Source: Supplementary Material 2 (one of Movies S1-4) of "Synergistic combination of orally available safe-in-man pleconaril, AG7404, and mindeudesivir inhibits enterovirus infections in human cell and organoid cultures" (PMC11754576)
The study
The authors test three oral antivirals (pleconaril, AG7404 and mindeudesivir), alone and combined, against enteroviruses in human cell lines and organoids. Heart organoids were grown from human induced pluripotent stem cells (reprogrammed dermal fibroblasts) and used on day 53 of differentiation.

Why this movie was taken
It belongs to a set of films of heart organoids, infected with coxsackievirus B5 (CVB5) or mock-infected, with or without drugs (0.1 µM pleconaril, 1 µM AG7404, 10 µM mindeudesivir), recorded 72 h after infection to follow contraction. The file's caption does not give the condition, so it is unsure whether this organoid was infected or drug-treated. Single panel, brightfield, 10x objective, colour camera; no fluorescent marker, so colours are only the look of the tissue in transmitted light. 77 frames; frame interval and scale are not stated, and no clock or scale bar is visible in the frames supplied.

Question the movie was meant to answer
Does this organoid show contractile movement during the clip and, if so, in which regions, how strongly and with what rhythm?

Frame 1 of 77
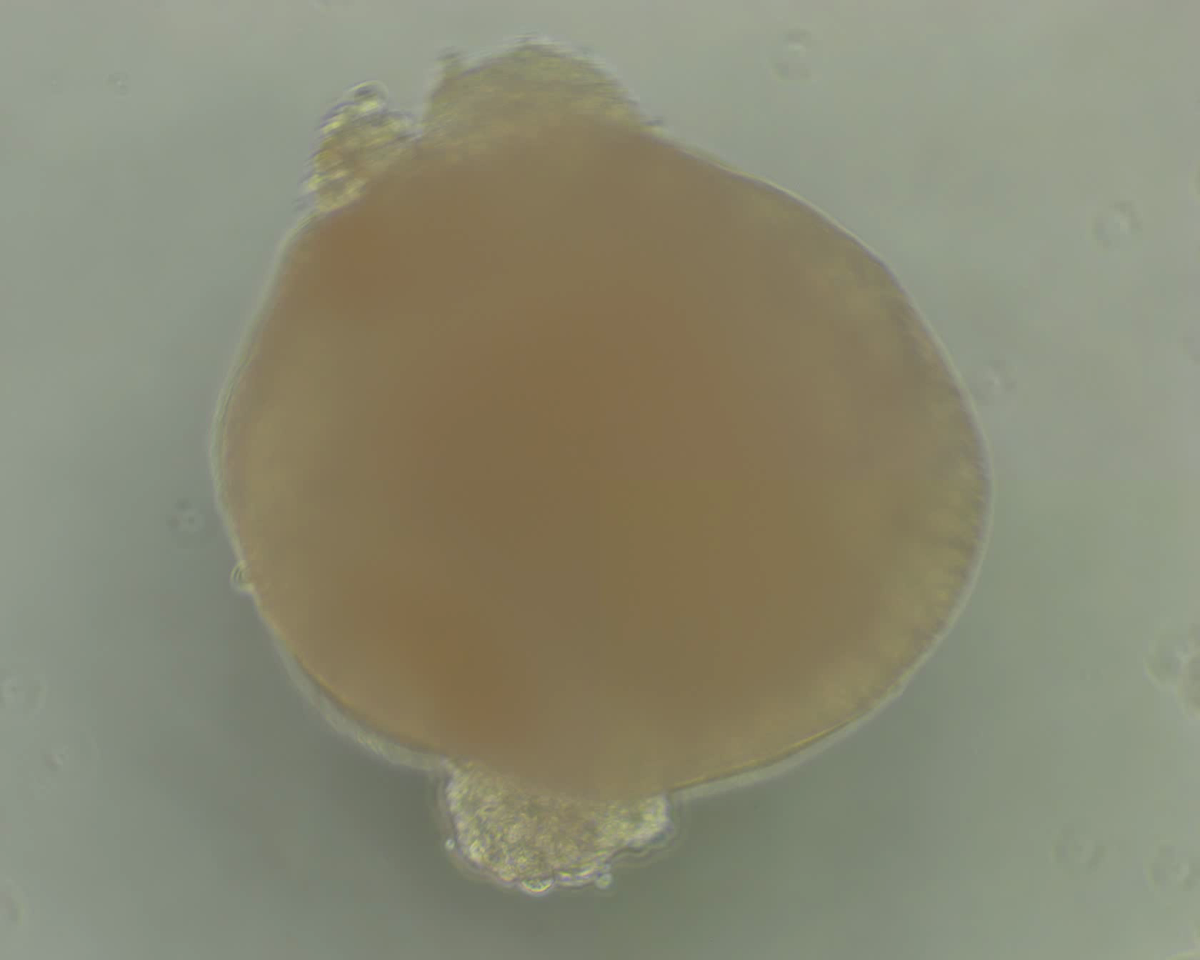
This heart organoid is a ball of human tissue grown from reprogrammed fibroblasts, in which cardiomyocytes probably sit among stromal and other supporting cells. In such tissue, pacemaker-like cells fire spontaneously, gap junctions pass the action potential on, and calcium entry triggers further release from the sarcoplasmic reticulum, so that sarcomeres shorten together. Coxsackieviruses enter cardiomyocytes through the CAR receptor, and in related CVB3 the 2A protease cleaves dystrophin and so disrupts force transmission to the matrix [PMC6264230], so infection could silence beating by killing cells or uncoupling their contractile machinery. Pleconaril blocks the capsid, AG7404 the 3C protease and mindeudesivir the viral polymerase [PMC12783043]; contraction at 72 h is therefore a functional readout of tissue protection, although this organoid's condition is unknown.

At this moment the organoid is a compact, coherent tissue: its main body is too thick for light to resolve single cells, and a smooth, continuous border encloses most of it. Granular outgrowths emerge at two opposite poles, two neighbouring lobes at one and a single lobe with rounded cells along its edge at the other. These may be loosely packed proliferating cells, or cells being shed or dying; granularity alone cannot diagnose infection. Cells in the paired lobes are smeared along one direction while those of the single lobe can still be made out, so the paired-lobe pole is probably already moving, and this frame is not a safe picture of the resting tissue.

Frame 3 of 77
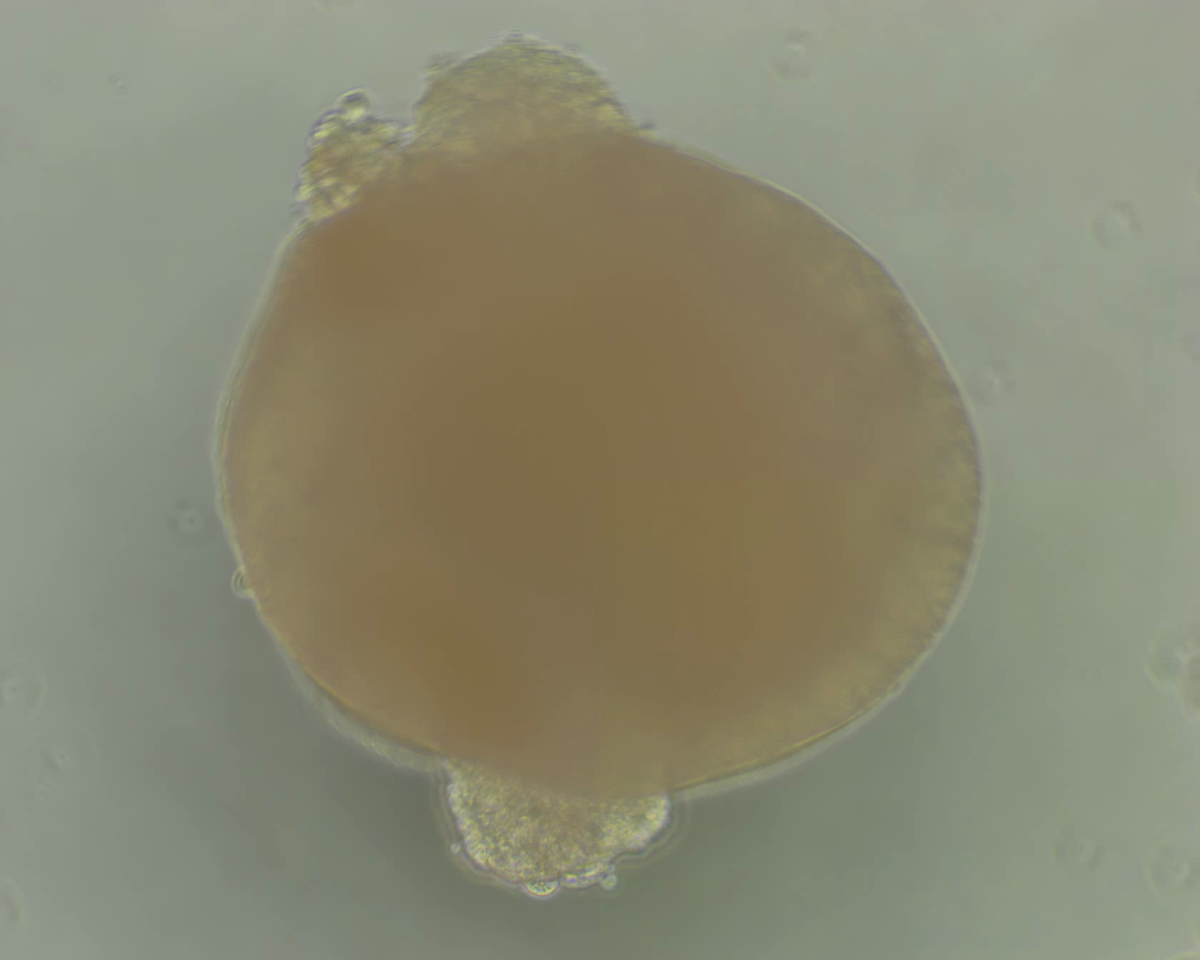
The organoid reaches the turning point of one movement and starts to fall back from it, probably the end of a contraction giving way to relaxation. From frame 1 to 2 the paired lobes still edge toward the broad flank and the equator of that flank bulges slightly further. By frame 3 both have reversed: the lobes swing away from the flank and its border draws in, so the body narrows by about one percent. The tissue also turns back by nearly one degree about a point near the single-lobe pole, which itself moves only slightly. Material in the surrounding medium stays still, which argues against stage drift.

Cardiomyocytes letting go of tension within the opaque body, with the stretched matrix pulling the tissue back, could produce this combined turn and narrowing. The lobes keep their form and are probably carried along. A passive roll of a free organoid would explain the turn but not the narrowing or so quick a reversal. Where the force arises cannot be seen, and direction alone does not prove which extreme is the contracted one; repetition would establish beating. Infection status cannot be inferred.

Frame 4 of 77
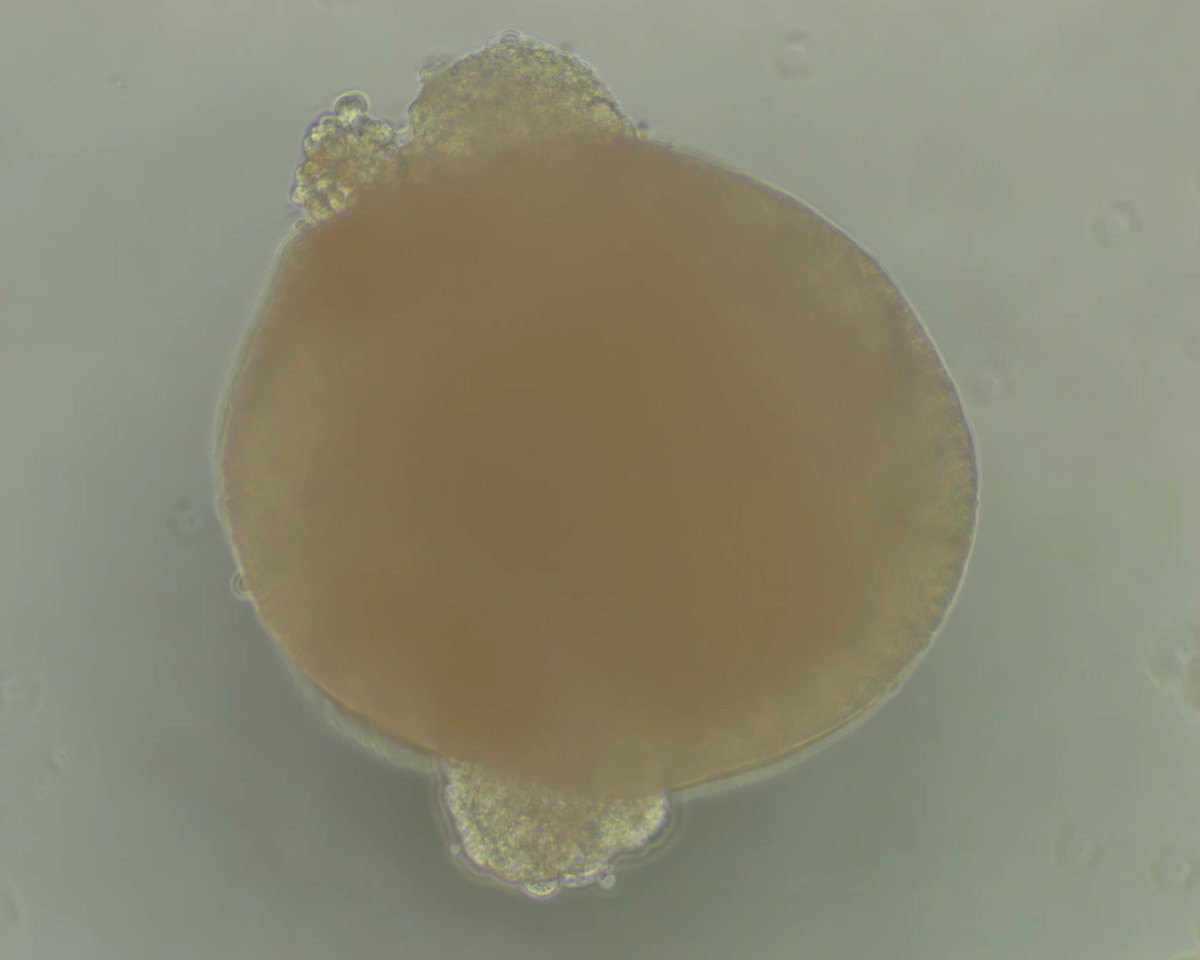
The organoid continues the same fall-back and slows, as expected in the late part of relaxation, when most crossbridges have detached and elastic matrix returns the tissue to its resting shape. The border of the broad flank draws in a little further while the opposite border shifts very little, so the body narrows by about another half percent. The paired lobes shift slightly further away from that flank. Their cells now look crisp where they were smeared in frame 3, which suggests that the tissue was moving fast then and has slowed, although tilting into focus could also sharpen them.

The body completes most of its remaining turn, only about a third of a degree, so turning and narrowing subside together. That shared time course fits one force being released better than two unrelated movements. The single lobe edges the same way as the paired lobes, by a much smaller amount. Calcium removal in cardiomyocytes of the opaque body would be the likely cause, but no new stroke has been seen yet, so a beat is not established.

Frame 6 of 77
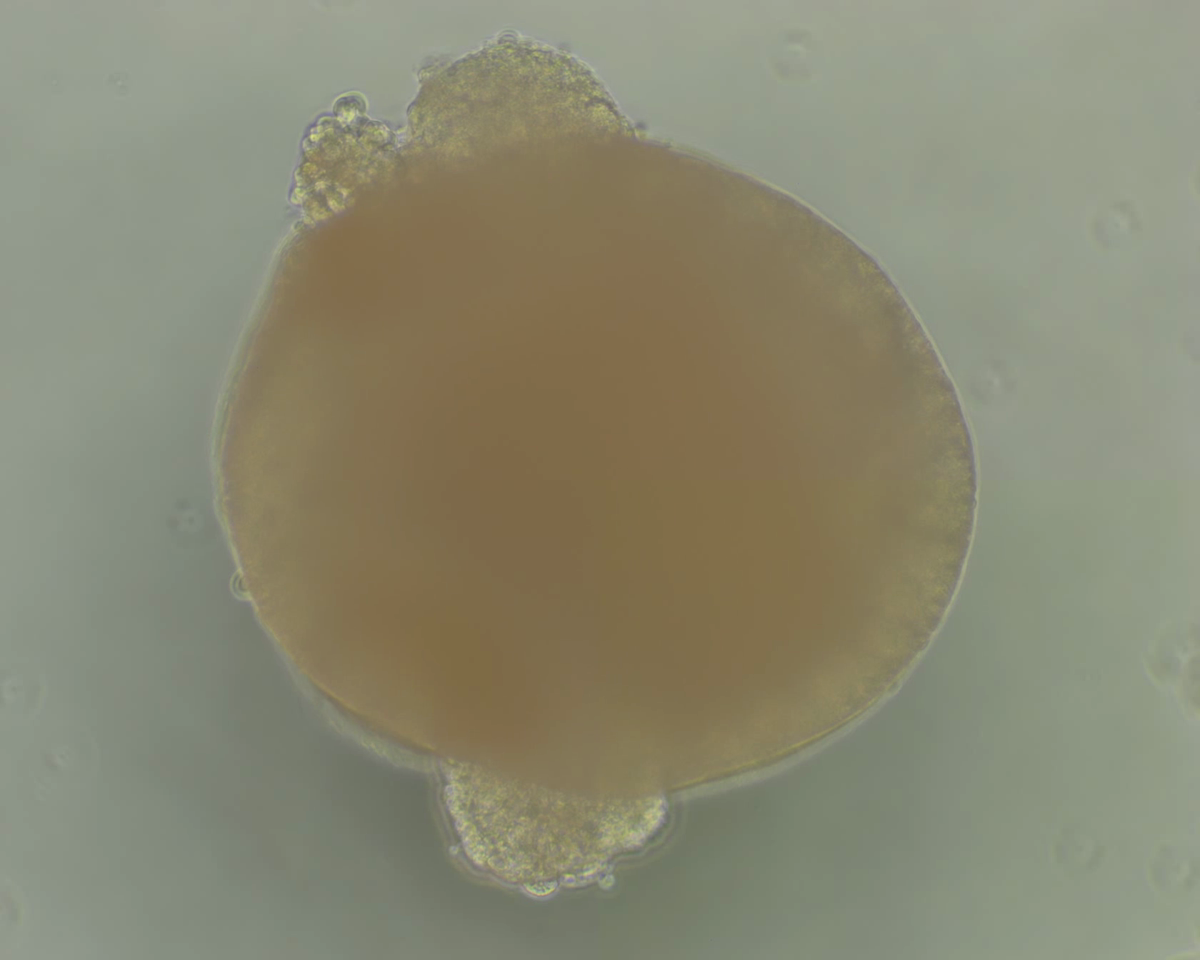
The organoid has nearly stopped moving, probably because its cardiomyocytes have relaxed and the tissue rests between contractions. The border of the broad flank and the opposite border barely shift from frame 4 to frame 6. The paired lobes still creep slightly away from the broad flank, and the single lobe edges the same way, but these steps are much smaller than the initial swing and close to the limit of what can be resolved.

A fast fall-back followed by an ever slower approach to a steady shape fits relaxation, in which SERCA and the sodium-calcium exchanger clear calcium, troponin switches off and the elastic tissue settles. In iPSC-derived cardiomyocytes, calcium transients decline more slowly than in adult rabbit or mouse cells and SERCA expression is low [PMC4586503], so a drawn-out tail would not be surprising. An organoid that had simply rolled to a new resting position would look much the same at this point. Only a fresh stroke of the flank and lobes can decide between them, and none has begun.

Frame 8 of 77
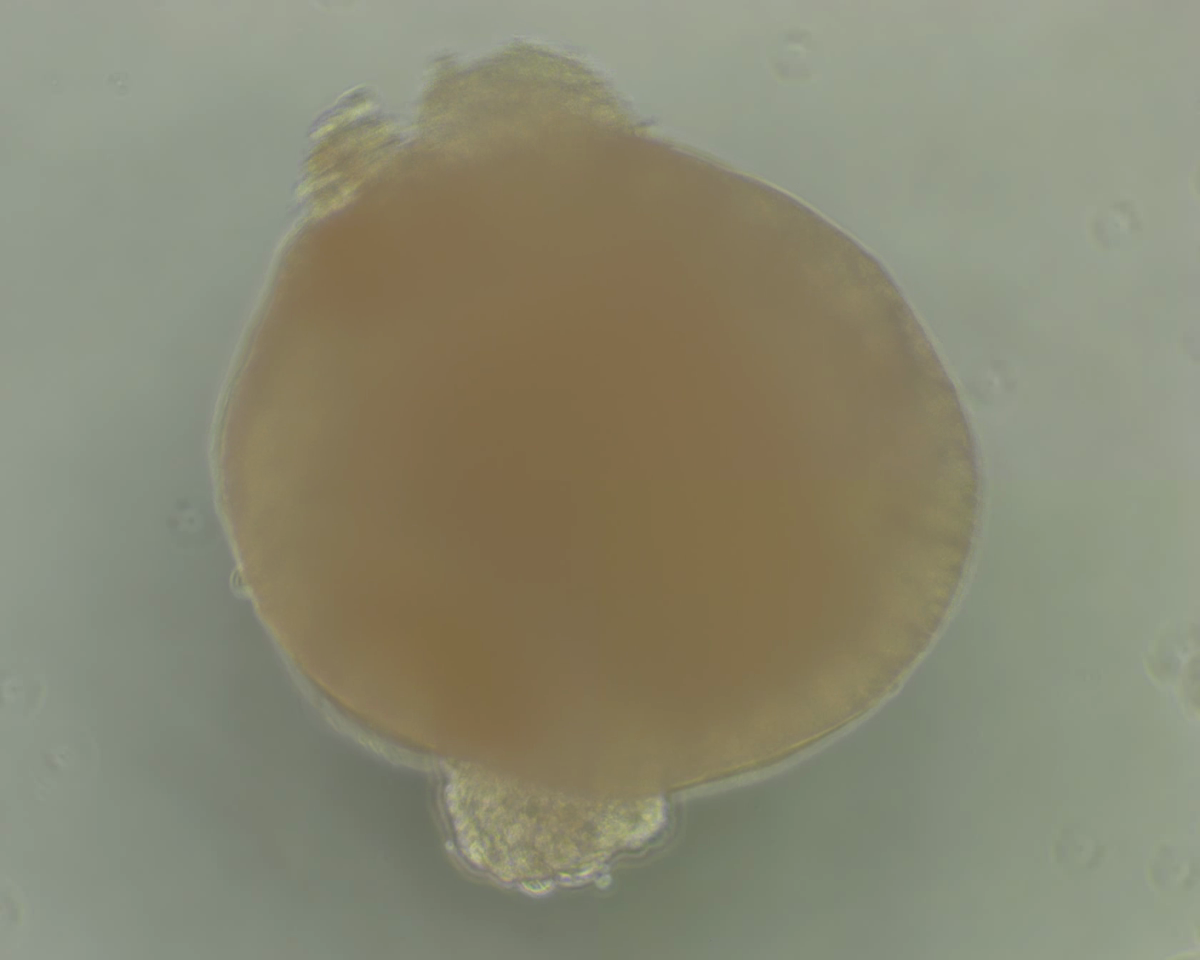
The organoid contracts abruptly, probably as a fresh wave of excitation releases calcium in its cardiomyocytes. It holds still through frame 7, then within one frame both paired lobes jerk toward the broad flank, and the larger one also dips very slightly toward the body. Their cells smear with the speed, while the single lobe at the other pole moves only about a third of a percent of body width, in the opposite direction, and keeps its cells discernible.

The equator of the broad flank pushes outward by less than one percent of body width, while the flank nearer the lobes moves much less and so looks flatter. The opposite border hardly moves in or out, but its tissue slides along toward the paired lobes. Together these shifts mean that the whole organoid turns by nearly half a degree while its equator starts to widen. Turning alone would keep the shape, so the widening favours active shortening, with nearly incompressible tissue displaced sideways; the turn itself may be the organoid rocking against its support. The steady shape of frames 6 and 7 now looks like rest. Where the force arises remains hidden, and rhythm needs another cycle.

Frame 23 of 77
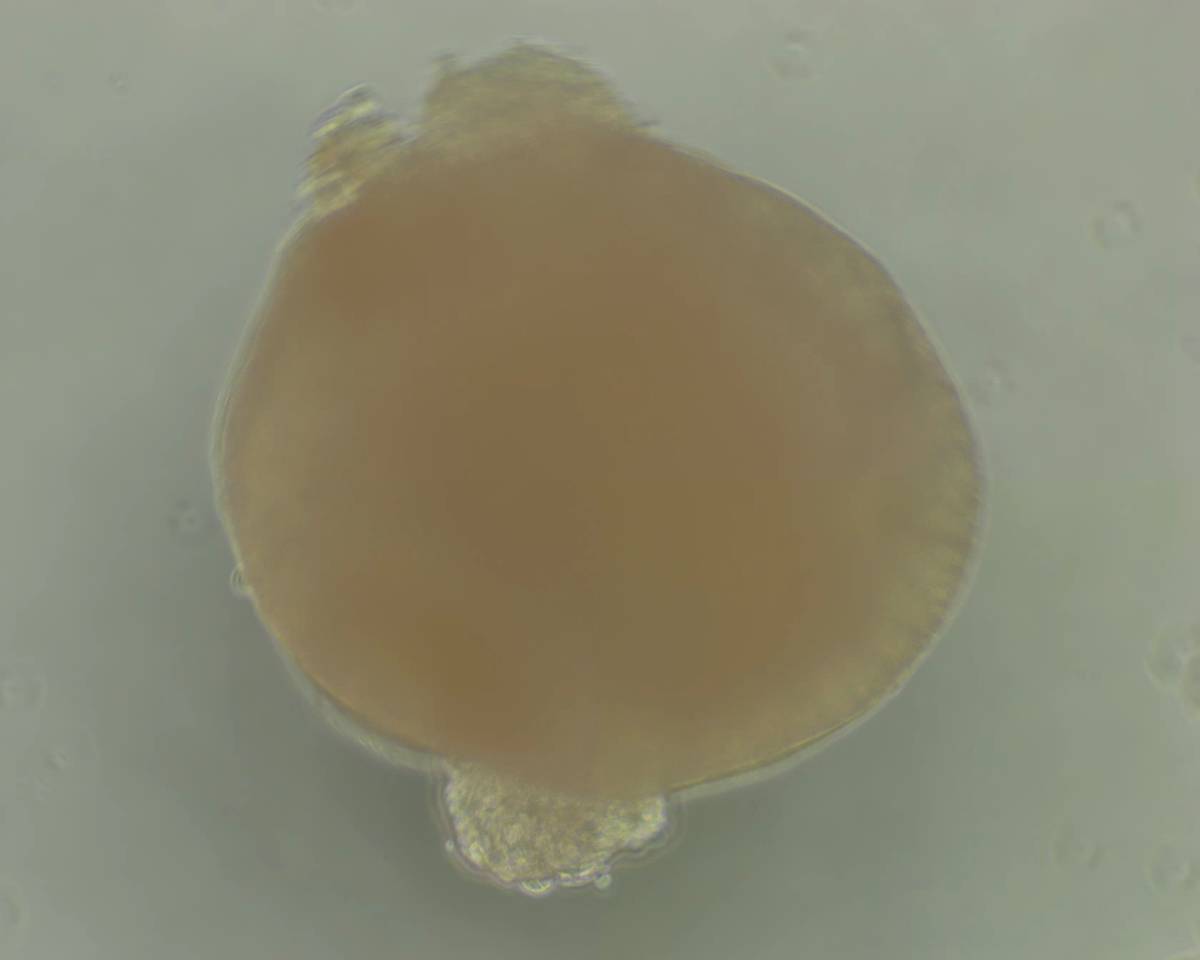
The organoid beats repeatedly, so its cardiomyocytes still couple excitation to contraction. The stroke that began at frame 8 peaks at 9, relaxes mainly through 10 and 11, and gives way to rest through frame 14. The next beat displaces the tissue in frames 16 and 17, relaxes through 18 and 19 and leaves it nearly still until frame 22. At frame 23 the paired lobes jerk toward the broad flank again, along the same path as at frame 8 but caught slightly later in the stroke.

At each peak the lobes have moved about three percent of body width and the equator of the broad flank bulges by about two, while the flank beside the lobes moves out less and looks flattened. The tissue on the opposite border slides toward the lobes, so the organoid rocks by about one and a half degrees around the single-lobe pole while widening by nearly two percent. The far pole's near-stillness is therefore partly that of a pivot, and does not show that its cells fail to contract.

Abrupt shortening and slower return match fast calcium release followed by slower clearance, and the near-identical strokes suggest a stable pacemaker and conduction path. Spacing is seven to eight frames, though regularity needs more beats. Preserved beating alone does not reveal infection or treatment.

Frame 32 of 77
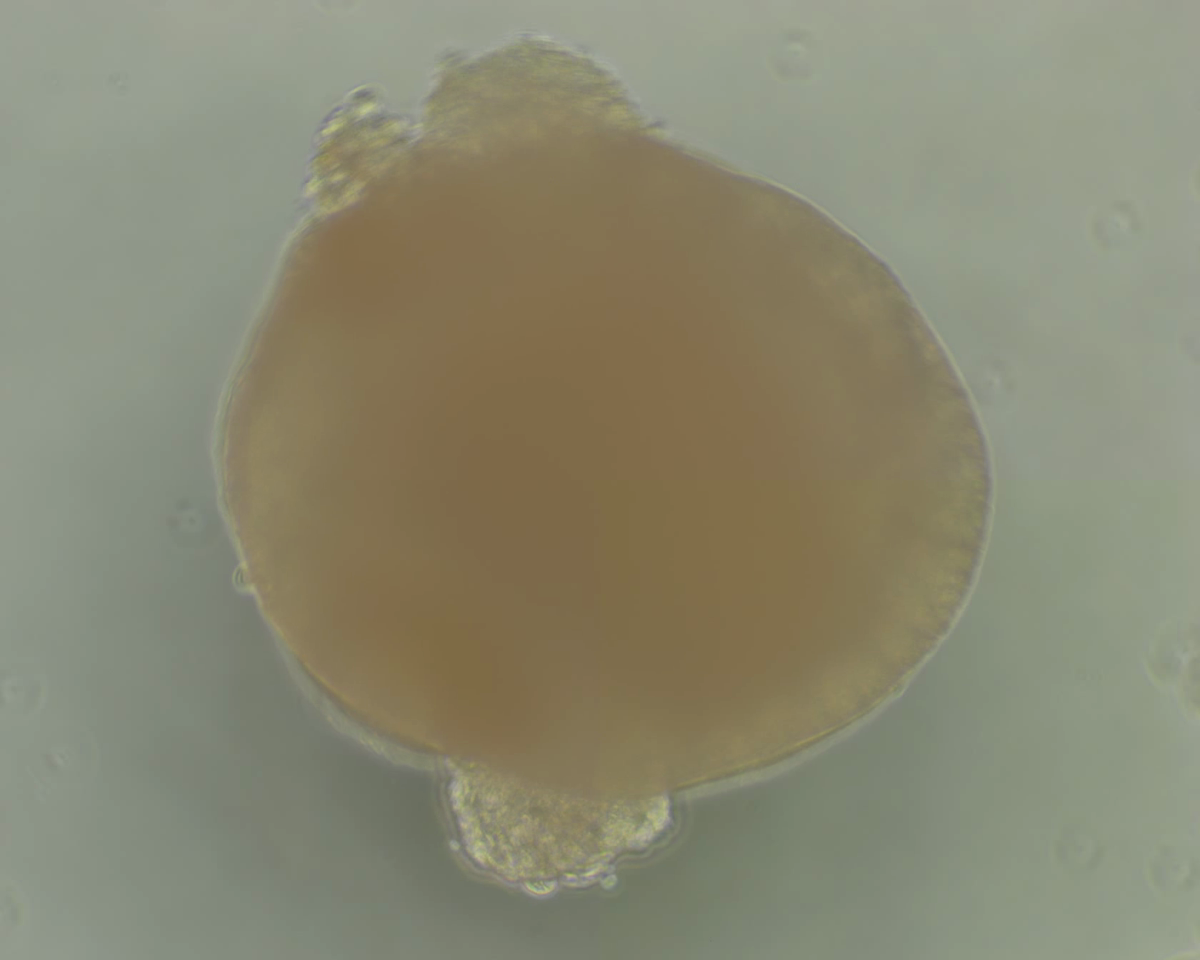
The organoid completes one beat and makes another, so its pacemaking and contraction continue without visible weakening. The frame 23 stroke peaks at 24; the tissue is already about halfway back at 25, finishes most of its recoil by 26 and 27, and rests through frame 29 in its earlier shape. The next stroke just begins at 30 and is almost complete at 31. At frame 32 relaxation has started in the paired lobes, while the flank beside them is still flattened and its equator remains pushed out about two percent of body width. With strokes near frames 8, 15 to 16, 23 and 30 to 31, the rhythm looks regular, although the rate in time is unknown.

At frame 23 the larger lobe dips slightly toward the body, whereas in frames 31 and 32 the dip fades and the flank is flatter. These are earlier and later phases of one contraction pattern, rather than a stronger beat. The single lobe shifts only slightly, near the point about which the organoid rocks. The repeated recoil fits intact elastic matrix and calcium clearance, but does not reveal infection or treatment.

